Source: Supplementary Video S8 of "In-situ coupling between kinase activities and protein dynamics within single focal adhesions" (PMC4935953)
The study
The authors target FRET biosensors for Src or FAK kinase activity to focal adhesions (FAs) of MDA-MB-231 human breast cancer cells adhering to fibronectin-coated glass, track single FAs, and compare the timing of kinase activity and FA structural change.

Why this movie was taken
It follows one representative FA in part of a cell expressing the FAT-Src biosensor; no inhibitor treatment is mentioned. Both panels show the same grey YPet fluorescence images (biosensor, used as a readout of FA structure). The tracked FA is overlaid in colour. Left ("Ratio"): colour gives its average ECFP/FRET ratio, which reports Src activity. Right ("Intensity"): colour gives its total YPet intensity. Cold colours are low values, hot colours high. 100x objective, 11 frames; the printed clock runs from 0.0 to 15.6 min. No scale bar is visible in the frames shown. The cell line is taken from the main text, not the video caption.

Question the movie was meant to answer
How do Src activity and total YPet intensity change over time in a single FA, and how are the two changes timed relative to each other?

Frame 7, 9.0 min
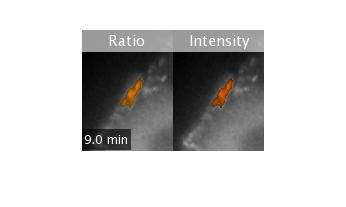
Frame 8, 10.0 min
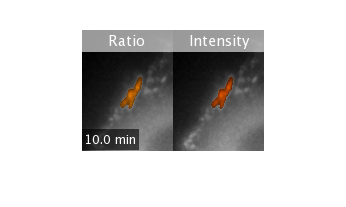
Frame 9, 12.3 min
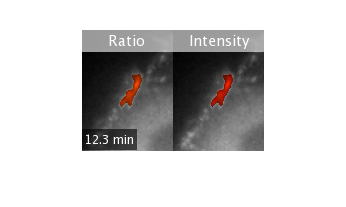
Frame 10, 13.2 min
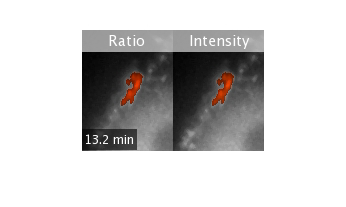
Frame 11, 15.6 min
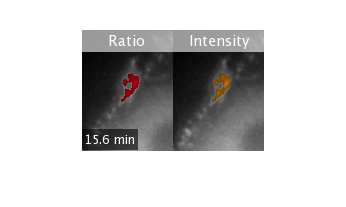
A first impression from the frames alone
The youngest part of the plaque survives while the oldest part is dismantled. Seen: a dim spot outside the tip at 12.3 min is joined into the hook by 13.2 min and is still inside the outline at 15.6 min, while the older inner prongs fade or thin and the body narrows. Inference: turnover may be set by local age or distance from the moving margin, so one plaque holds an assembling and a disassembling domain. High Src activity could then belong to the surviving young end, which would explain the highest ratio during net loss without Src driving that loss.

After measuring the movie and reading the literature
Adhesion grows outward while its inner end fades
In one attachment site of one spreading cancer cell, the outer end grew while the inner end faded, and in the last interval most of it dimmed while a small new spot held its brightness, but one movie cannot show that age decides which part survives.

First, what could not be shown. Whether age decides survival needs photoconversion, and whether the surviving end has high Src needs a ratio map inside the adhesion; the movie gives one average ratio per adhesion. Everything below is one adhesion in one cell.

What is seen is mostly what the first reader saw. The overlay keeps the grey YPet texture, so intensity can be followed under it. A spot outside the tip rises from 18 to 53 to 63 units between 12.3 and 15.6 min and enters the outline at 13.2 min. The inner prongs fade, but the right one starts between 7.4 and 9.0 min. Between 7.4 and 13.2 min the inner third falls to 0.68 while the outer third grows fourfold, and the centroid moves outward by 7.6 px. Growth and loss therefore coexist in one outline. Total intensity is flat for the first part of that period and then rises.

The last interval is less clear. Five of six sampled parts dim. Averaged over plausible alignments, shaft, centre and prongs keep 0.73, 0.61 and 0.53-0.56, the cap 0.63, and the knob 0.99, with overlapping ranges. Letting each part move gives a clean inner-to-outer order, though with poor fits for the weakest parts, while top-hat backgrounds give no stable order. Pixel age predicts retention with rho between -0.00 and 0.32 depending on registration, and age is confounded with position. Part of the outline change is thresholding: uniform dimming predicts three of five zones within 0.15, but misses two. I withdraw my earlier statement that the tip dims most; the cap had moved out of a fixed bin.

Other spots fall similarly, with exceptions. A focus or lamp change is not established, because the cell body only returns to its earlier level. Bleaching is unlikely from Figure S3a, though that is a FAK-biosensor cell.

No other opened movie (0 of 4) shows age-ordered survival, but only S7 could, and its part-wise test was inconclusive.

Figure 5g prints this adhesion and 5e its whole-adhesion curves; parts of a plaque are not discussed in the passages read. Inner and outer subdomains are known from PMC6686007, and PMC6639384 places stable paxillin mostly at the inner half. The best reading is ordinary polarised remodelling, with a weak late gradient whose cause, age or position, is untested.

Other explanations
(1) Local age decides survival, as proposed: 10%. For: part order; knob retained. Against or neutral: age rho -0.00 to 0.32; confounded with position; cap (young) at 0.63 overlaps the centre. Needs photoconversion; cannot be run here.
(2) Distance from the moving margin decides, through the last interval too: 25%. For: axis profile 7.4-13.2 min, part order in a check, new spot beyond the tip (11.5 to 51). Against: top-hat order unstable; five of six parts dim.
(3) The knob is a neighbouring new adhesion captured by the mask: about 60%, compatible with the others. For: it starts detached and stays a separate peak. Against: a bridge joins it to the hook at 13.2 min.
(4) High Src belongs to the surviving young end: untestable. The ratio is one average colour for the adhesion.

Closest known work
PMC6686007, passages read: nearest. In protrusive adhesions paxillin exchanges fastest at the membrane end, called the newly assembling dynamic part. Same: distinct inner and outer subdomains in one adhesion. Differs: binding rates, not net gain and loss; no Src biosensor.
PMC6639384, passages read: photoconverted stable paxillin lies in the proximal half in 69% of adhesions, which argues against a generally more stable outer end; it also states that adhesions slide in migrating and stationary cells.
PMC11217342, passages read: centripetal sliding with disassembly after microtubule targeting.
PMC3136503, passages read: adhesions are born near the edge and die further in; whole-adhesion level.
PMC12494029, passages read: FAK activity and traction at single adhesions; no map inside an adhesion in what I read.
Left as new: only this one Src-biosensor example.

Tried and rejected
Withdrawn: 'youngest tip dims most' (fixed-bin artefact). Withdrawn: 'S7 refutes the age rule'. Its fixed bins show loss at both ends and first-masked pixels best kept, 0.88, but its inner tail was already visible unmasked in frame 1 and free tracking locks onto the middle. Weakened: field-wide dimming. Rejected: wrong panel crop; drift estimate caught by the frame border and a margin patch read as cell body. No subregional Src ratio can be recovered.

